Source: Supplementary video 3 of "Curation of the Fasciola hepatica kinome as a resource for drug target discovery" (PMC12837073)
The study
The authors catalogue the protein kinases of the liver fluke Fasciola hepatica, then culture immature and adult flukes with small-molecule kinase inhibitors (vandetanib, foretinib, tyrosine kinase-IN-1, ruboxistaurin), the reference drug triclabendazole or the solvent DMSO for three days, and check viability every 24 h.

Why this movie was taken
It is one of a set of reference videos illustrating the motility scale used in the drug tests: 0 = no movement even after mechanical stimulation with forceps, 1 = minimal, 2 = reduced, 3 = normal movement. It shows one adult fluke; in the study adults were collected from rat bile ducts 12–15 weeks after infection and kept in RPMI-1640 medium with chicken serum at 37 °C. The treatment, dose and time in culture of this worm are not stated. Single panel, colour, no fluorescent marker; the methods give a stereo microscope at 10× magnification. There is no clock or scale bar, and the frame interval is not given. A mouse pointer is visible in the first frame.

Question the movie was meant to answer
How much does this adult fluke move, and in which parts of its body?

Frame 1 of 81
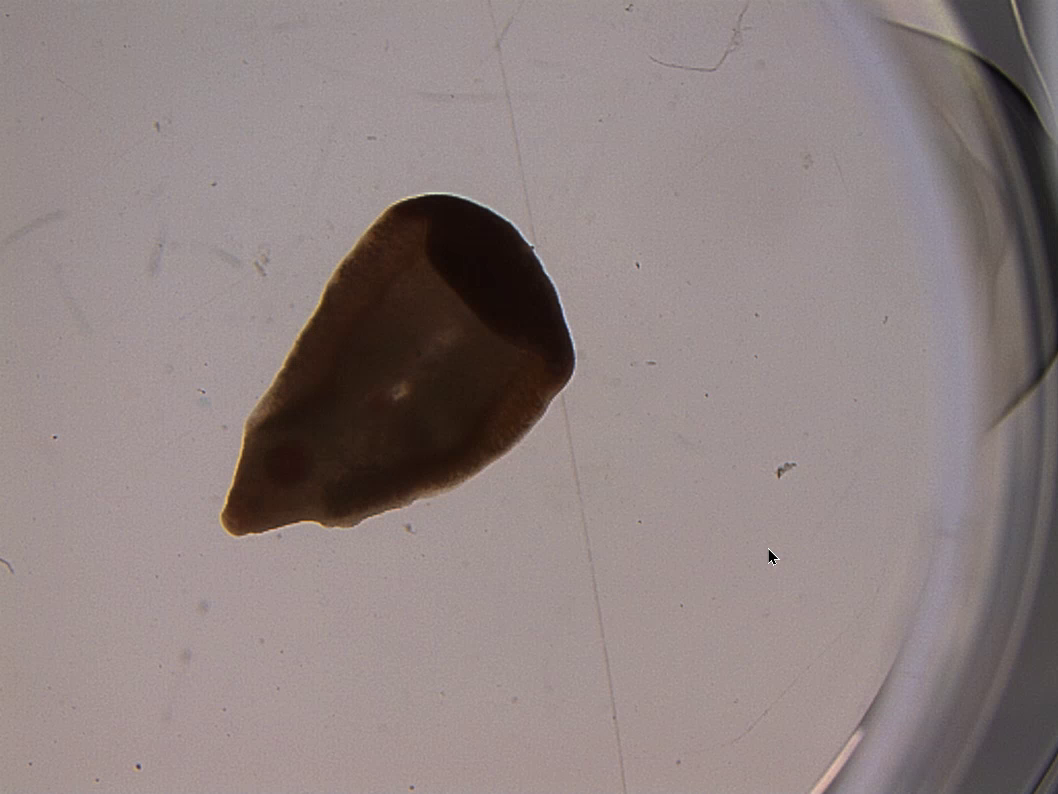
This adult liver fluke is a flat, unsegmented muscular sac, and its movement gives a readout of whether nerve, muscle and metabolism still work. The narrow cone is the head end, with the oral sucker expected at its tip; the round, dense disc just behind it is most likely the ventral sucker, which anchors the worm to the bile duct wall. Behind the shoulders the body broadens into the leaf that houses branched gut, testes and, along the margins, yolk glands, which probably contribute to the denser, granular borders seen here in transmitted light.

In flukes generally, circular, longitudinal and diagonal muscle layers lie beneath a syncytial tegument and work against fluid-filled parenchyma: circular fibres lengthen the body, longitudinal ones shorten it. Paired cerebral ganglia and nerve cords coordinate them. Kinase inhibitors could weaken this system at many levels, so motility is scored from 0 to 3, though this worm's treatment is unknown.

At this moment the fluke is short and broad, and its rear end appears folded over the body, since a sharply bounded, nearly opaque crescent suggests doubled tissue. The outline is intact, with a slight notch near one shoulder. Fold and shortening could reflect active contraction or passive posture; one frame cannot decide, nor give a score.

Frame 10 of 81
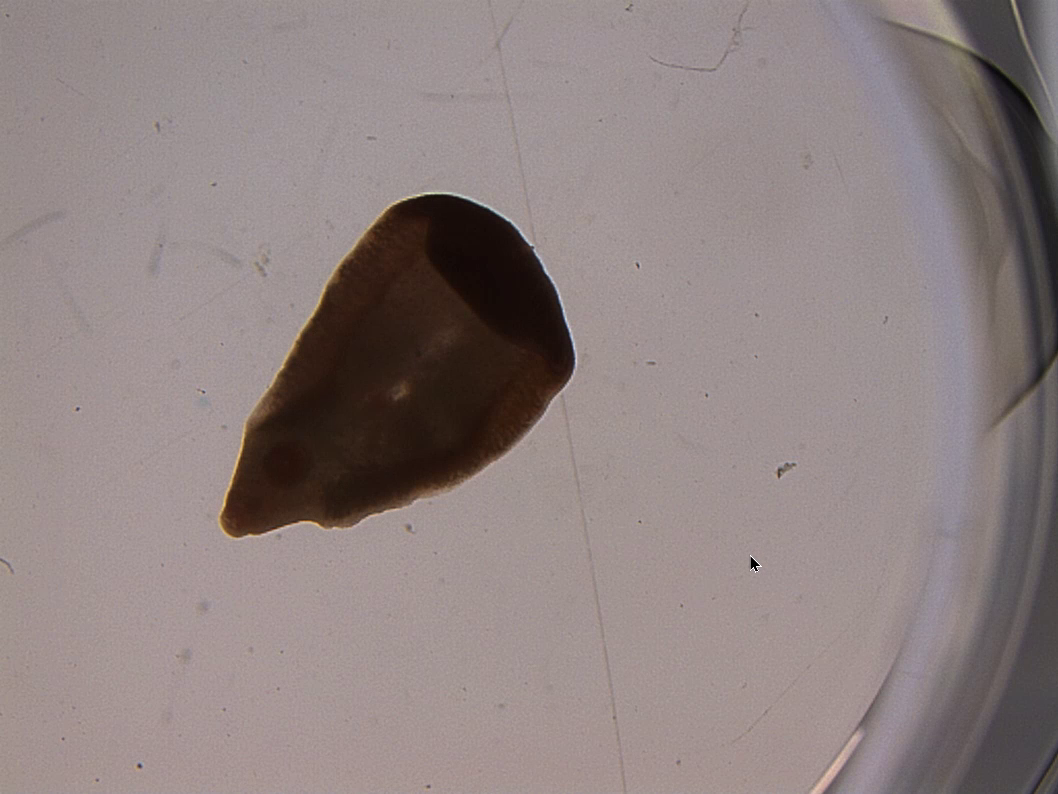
The fluke is essentially holding its posture. The rear fold, the lateral margins and the ventral sucker keep the same outline and position, so no wave of circular or longitudinal contraction has crossed the body. The only hint of activity is at the head end, where the tip of the cone and the margin by the shoulder notch seem to sit very slightly further out than before. This is close to the limit of what can be resolved, so it is at most a possible small extension, perhaps from circular muscle tone in the forebody.

The unchanged fold makes a rapid, ongoing contraction unlikely, but it could still be held by steady muscle tone or simply lie there passively. Stillness alone does not mean death: a fluke may pause between contractions, and the interval here is short and of unknown length. No forceps touch the worm, so its response to stimulation remains untested.

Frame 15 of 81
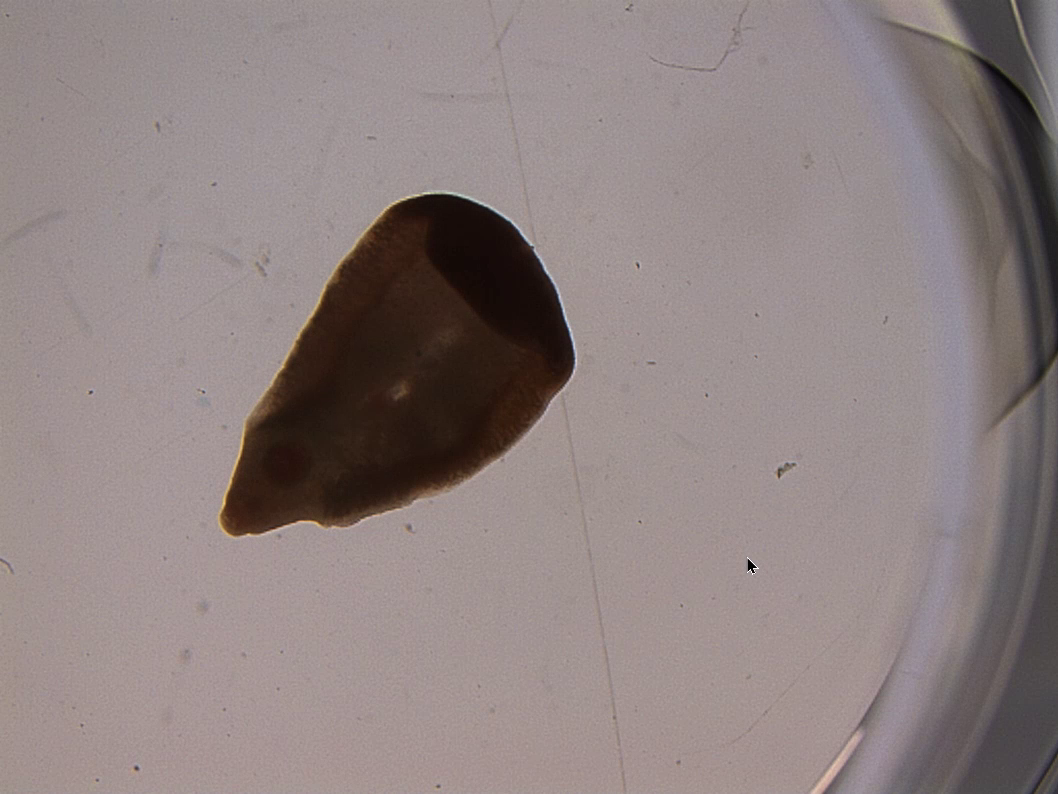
The fluke's forebody keeps shifting very slightly, so the small extension suspected earlier gains some support. The head margin on the side away from the notch creeps a little further outward, while the underside of the tip and the body margin flanking the notch draw in. Each shift is about a quarter of a percent of the visible body length or less, and the ventral sucker barely takes part. One margin bulging while the opposite one draws in suggests the start of a sideways bend of the cone, not a plain lengthening, probably from weak longitudinal muscle on one side.

The rear fold's edge also slides by a similar tiny amount toward the rear, but no contraction wave crosses the broad margins. This points to little rhythmic output from the nerve cords to the body-wall muscle, or to muscle that responds poorly; the movie cannot separate these. The intact outline shows only that the body wall has not grossly broken down. With an unknown frame interval and no touch from forceps, passive settling still cannot be excluded.

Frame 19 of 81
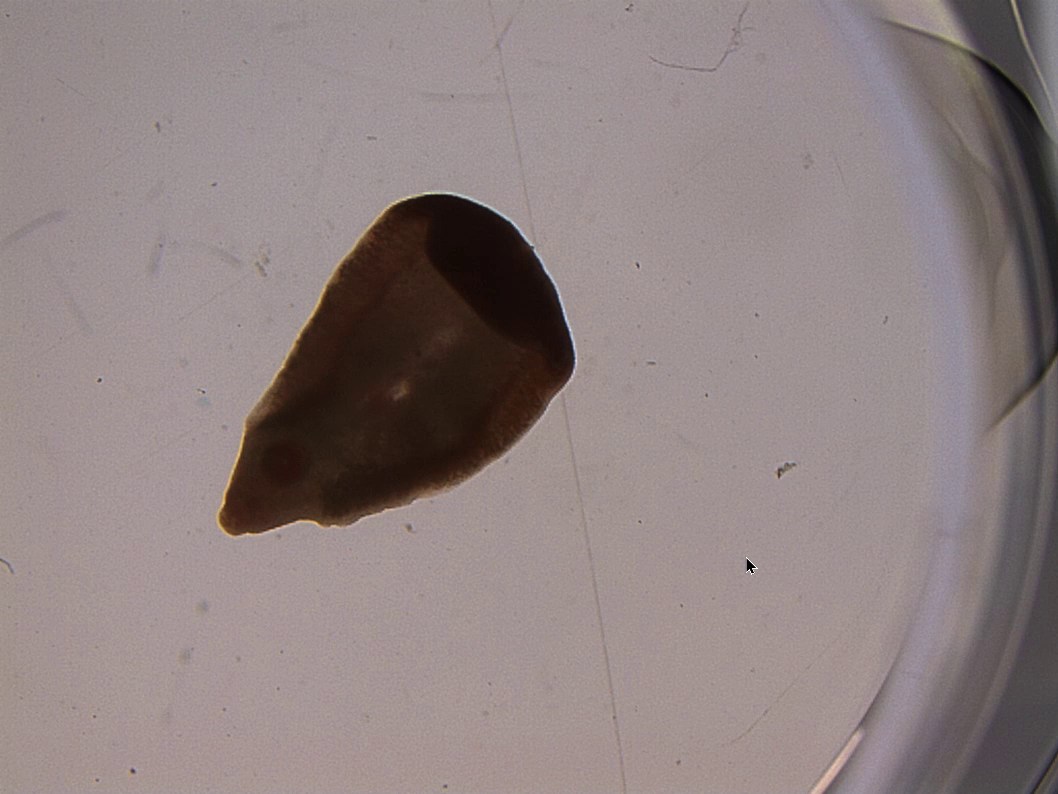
The fluke may be producing a very weak, local movement in its forebody while the rest of the body stays still. The ventral sucker and the tip of the head cone sit slightly further outward and away from the shoulder notch than before, mostly by the end of the interval. The shift is barely above the limit of detection, but the rear fold and broad margins keep their positions, so the whole worm has not simply slid.

If real, this probably reflects low-level contraction of the forebody muscle, or of the sucker's own muscle, without spreading into a body-wide wave. The forebody is typically the most active region in flukes because the suckers and cerebral ganglia lie there. A passive cause remains possible, since loose particles drift beside the worm and show that the medium is moving. Even an active twitch this small would be far from normal motility; a repeated or larger shift is needed to confirm it.

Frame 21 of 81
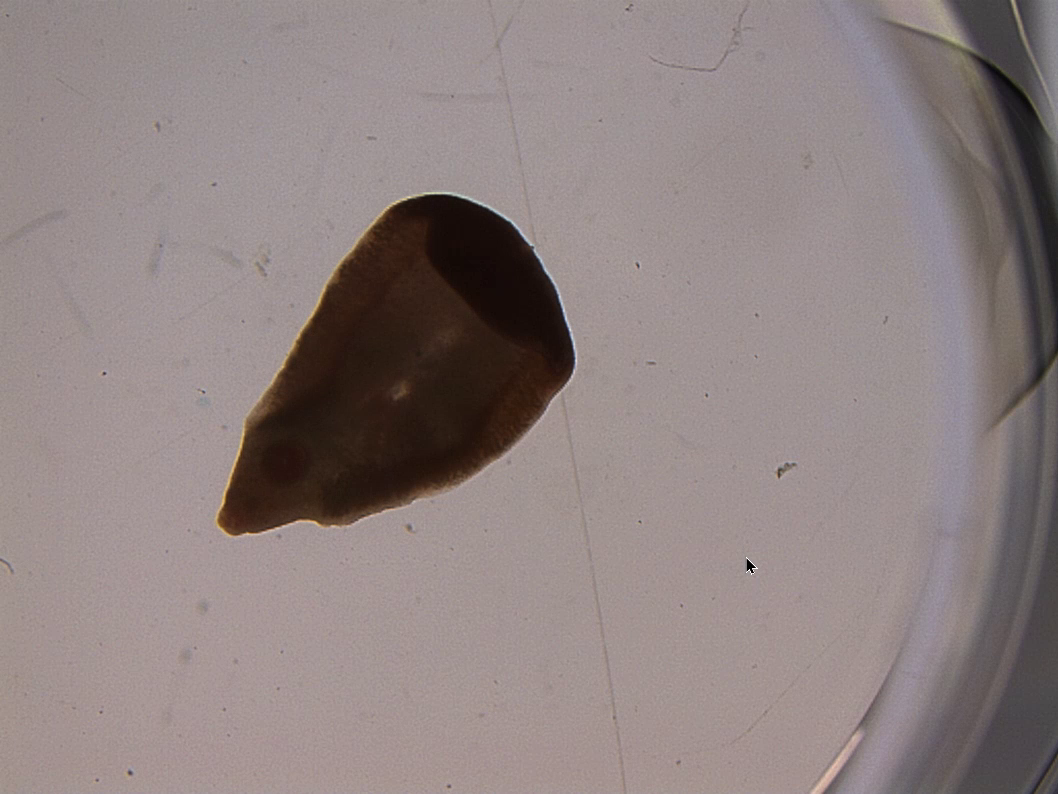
The fluke's forebody adds only a hair to its bend over this very short interval, and the ventral sucker, rear fold and broad margins hold their places. The tip of the cone now stands at its furthest from the notched side so far.

The step itself is too small to read as a contraction, but it completes a slow, one-directional displacement that has built up since the start to a little over half a percent of the visible body length. Margin, tip and sucker have moved in the same direction while the body behind them stayed nearly still, so the cone has bent sideways with slight lengthening. Weak longitudinal muscle on the side away from the notch, with some circular tone, would do this. Small particles near the forebody keep drifting while the body stays put, so moving medium could still nudge the thin, free head tip; a return stroke would argue for muscle. So far the clearest activity is confined to the forebody.

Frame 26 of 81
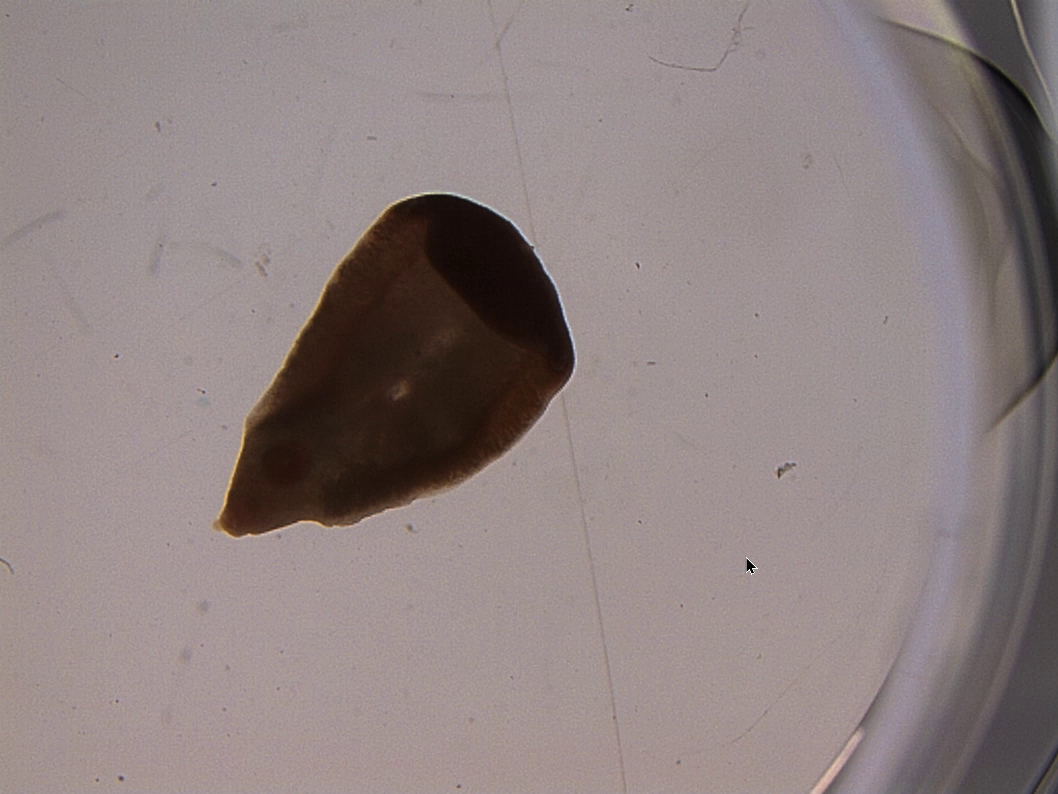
The fluke's forebody swings back: the head cone reverses much of the bend it had built up, and a small, paler knob pushes out at the outer corner of its tip at the same time. The head margin away from the notch draws in, the underside of the tip and neck move out again toward the notched side, and the ventral sucker returns part of the way with them. The broad margins and rear fold hardly move, so the forebody is changing shape and the worm is not sliding.

The outward bend took most of the movie so far, while this return takes only a few frames. Such a slow swing with a quicker release fits weak muscle activity followed by relaxation, and is harder to explain by one-way settling or by the slow, steady drift of nearby particles. It makes a living worm more likely.

The knob lies where the oral sucker is expected. It could be the sucker's rim, the adjoining body wall, or material leaving the mouth. Its appearance during the recoil suggests that the same forebody muscle, or the pharynx, squeezed it out, but coincidence in time does not prove that. The movement does not spread into the hindbody, so the pattern so far fits minimal movement of the head end.

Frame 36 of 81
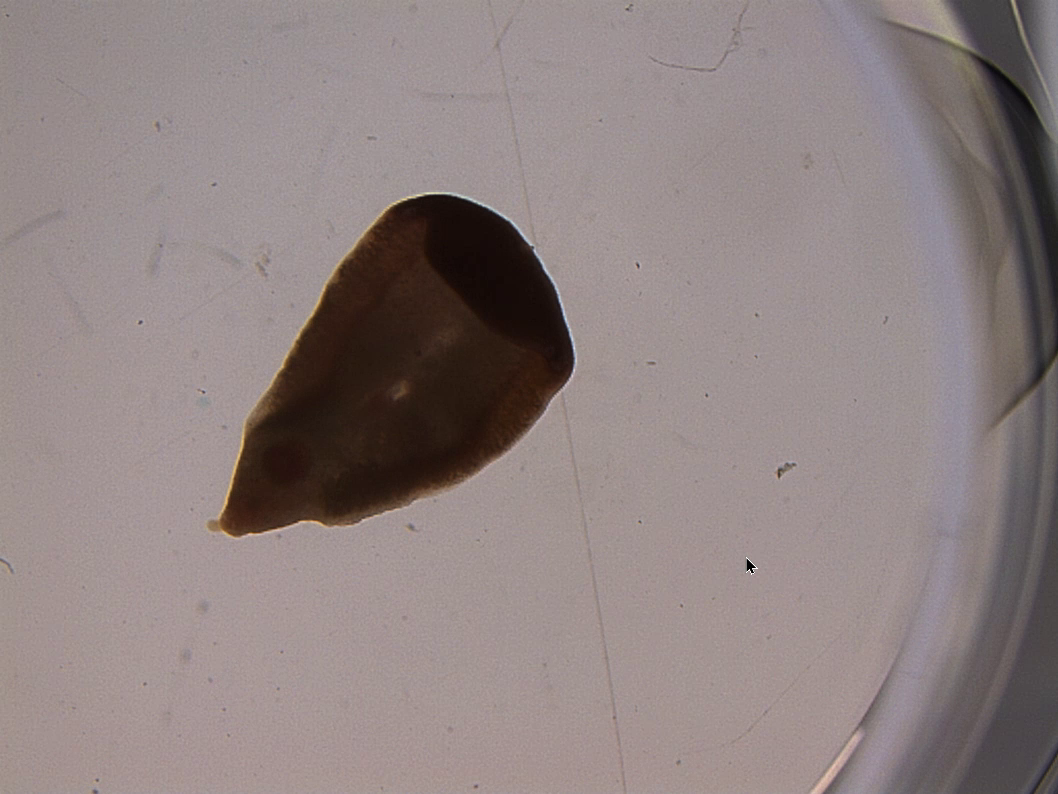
The fluke pushes a small, rounded bead out of its head tip and makes a second, weaker swing of the forebody meanwhile. The bead swells mainly in the first half of the interval, then holds nearly constant. It is much paler than the body and joined to the tip by a narrow base, so it looks more like extruded material than a moving lip.

Around the middle of the interval the head margin bulges outward again, the body flank beside the notch dips inward and the ventral sucker shifts with them; all then return. The excursion is under half as large as the first on the head margin, and the rear fold and broad hind margins stay in place. A second out-and-back movement of several forebody parts fits sporadic, weak muscle contraction.

The fluke's gut caeca end blindly and digestion products are periodically regurgitated (PMC9143473), so the bead is probably gut material or mucus squeezed out by the pharynx or forebody muscle. A bleb of damaged tegument or everted tissue would look similar; blebs form on adult flukes exposed to the kinase inhibitor imatinib (PMC7779637), though this worm's treatment is unknown. Slow leakage would need no muscle, so the bead is weaker evidence for life than the swings.

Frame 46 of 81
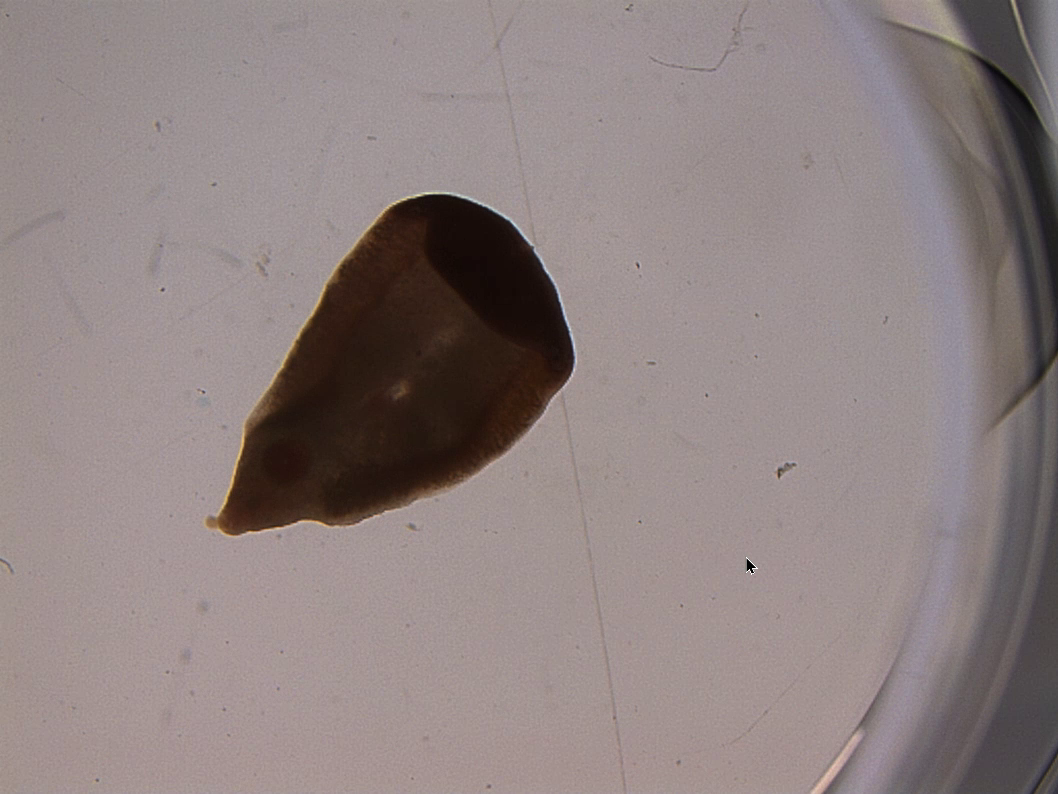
The fluke may be bending its forebody very slowly away from the notched shoulder: the head tip and ventral sucker shift slightly together in that direction, while the rear fold and broad margins stay put. The displacement is close to the limit of detection, but it builds up gradually and repeats the direction suspected earlier. If muscular, it probably reflects weak, one-sided longitudinal tone in the forebody, too feeble to spread backward. Slow passive relaxation of the folded body or gentle medium flow could do the same.

The bead at the head tip has stopped growing and travels with the tip. It neither disperses nor detaches, so watery gut fluid is less likely than cohesive mucus, viscous gut material, or a membrane-bound bleb or everted tissue. Its arrested growth also means that no continuing expulsion by the pharynx is visible. Any movement therefore remains minimal and anterior, with the response to forceps still untested.

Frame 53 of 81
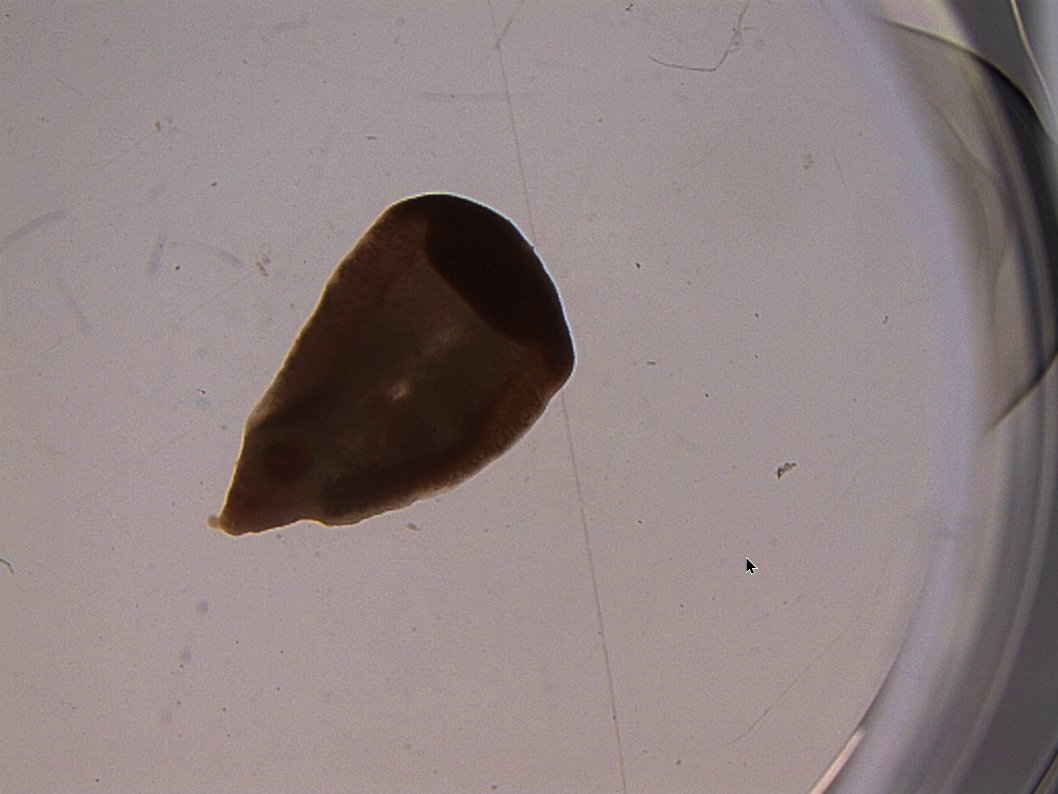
The fluke is at rest again: the forebody does not continue the slow bend suspected in the previous interval, and the ventral sucker, shoulder notch, broad margins and rear fold all hold their places. The pause neither confirms nor excludes weak muscle tone, but it gives no sign of regular, repeated contraction.

The bead stays attached at the head tip and does not grow, though it may sit very slightly closer to the tip than before. If real, that could be a faint relaxation or retraction of the tip, or the bead settling passively on its narrow base; the shift is too small to count as movement. Its persistence still favours cohesive material or a membrane-bound bleb over freely dispersing fluid. The body wall has not visibly joined in, so any activity in this unstimulated stretch remains minimal and confined to the head end.

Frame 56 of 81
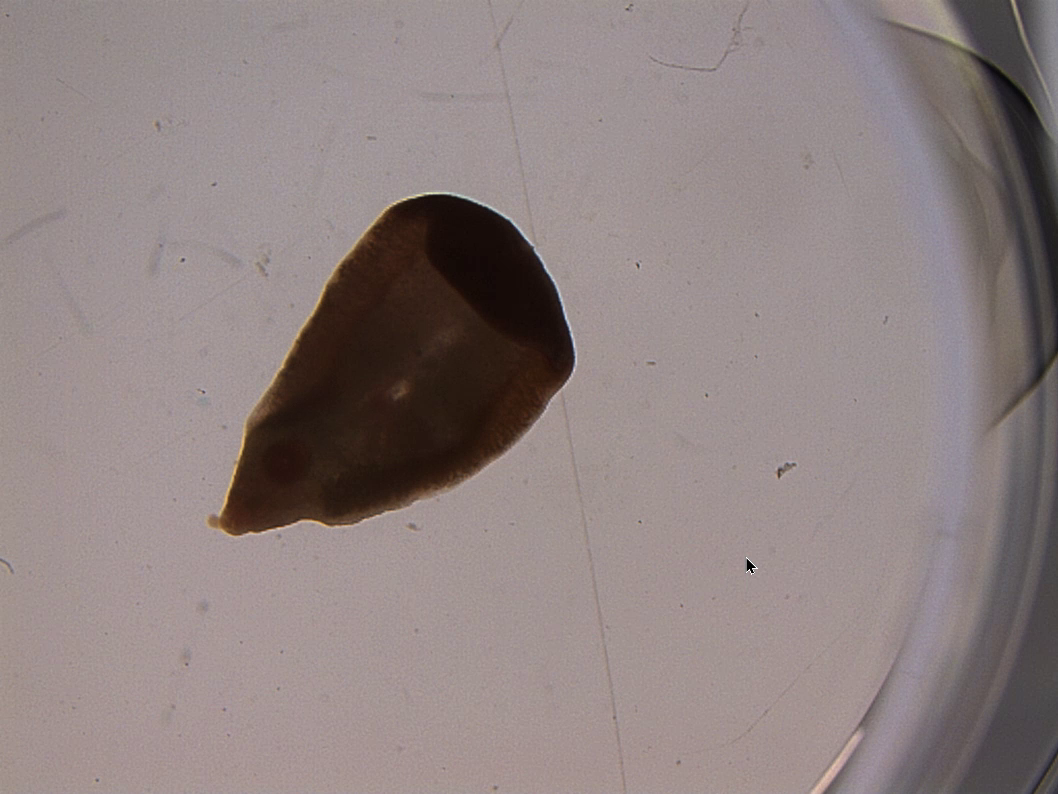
The fluke's forebody stays at rest: the ventral sucker and shoulder notch hold their positions, and the head margin varies by no more than a hair. The forebody has made no further clear swing since the slow bend, so any drive from the nerve cords to the muscle is sporadic and not rhythmic over this stretch.

The rear fold may have begun to shift very slightly, its inner edge sliding toward the rear by about a fifth of a percent of the visible body length, with the rear margin moving out by less. This is close to the limit of detection and could be passive.

The bead stays on its narrow base at the head tip without growing or shrinking, and the pharynx is not visibly expelling more material. A loose particle beside the body still drifts slightly while the head tip and bead stay still. Flow of this strength evidently does not move the tip here, which weakens medium flow as the cause of the earlier swings, though flow may differ near the worm.

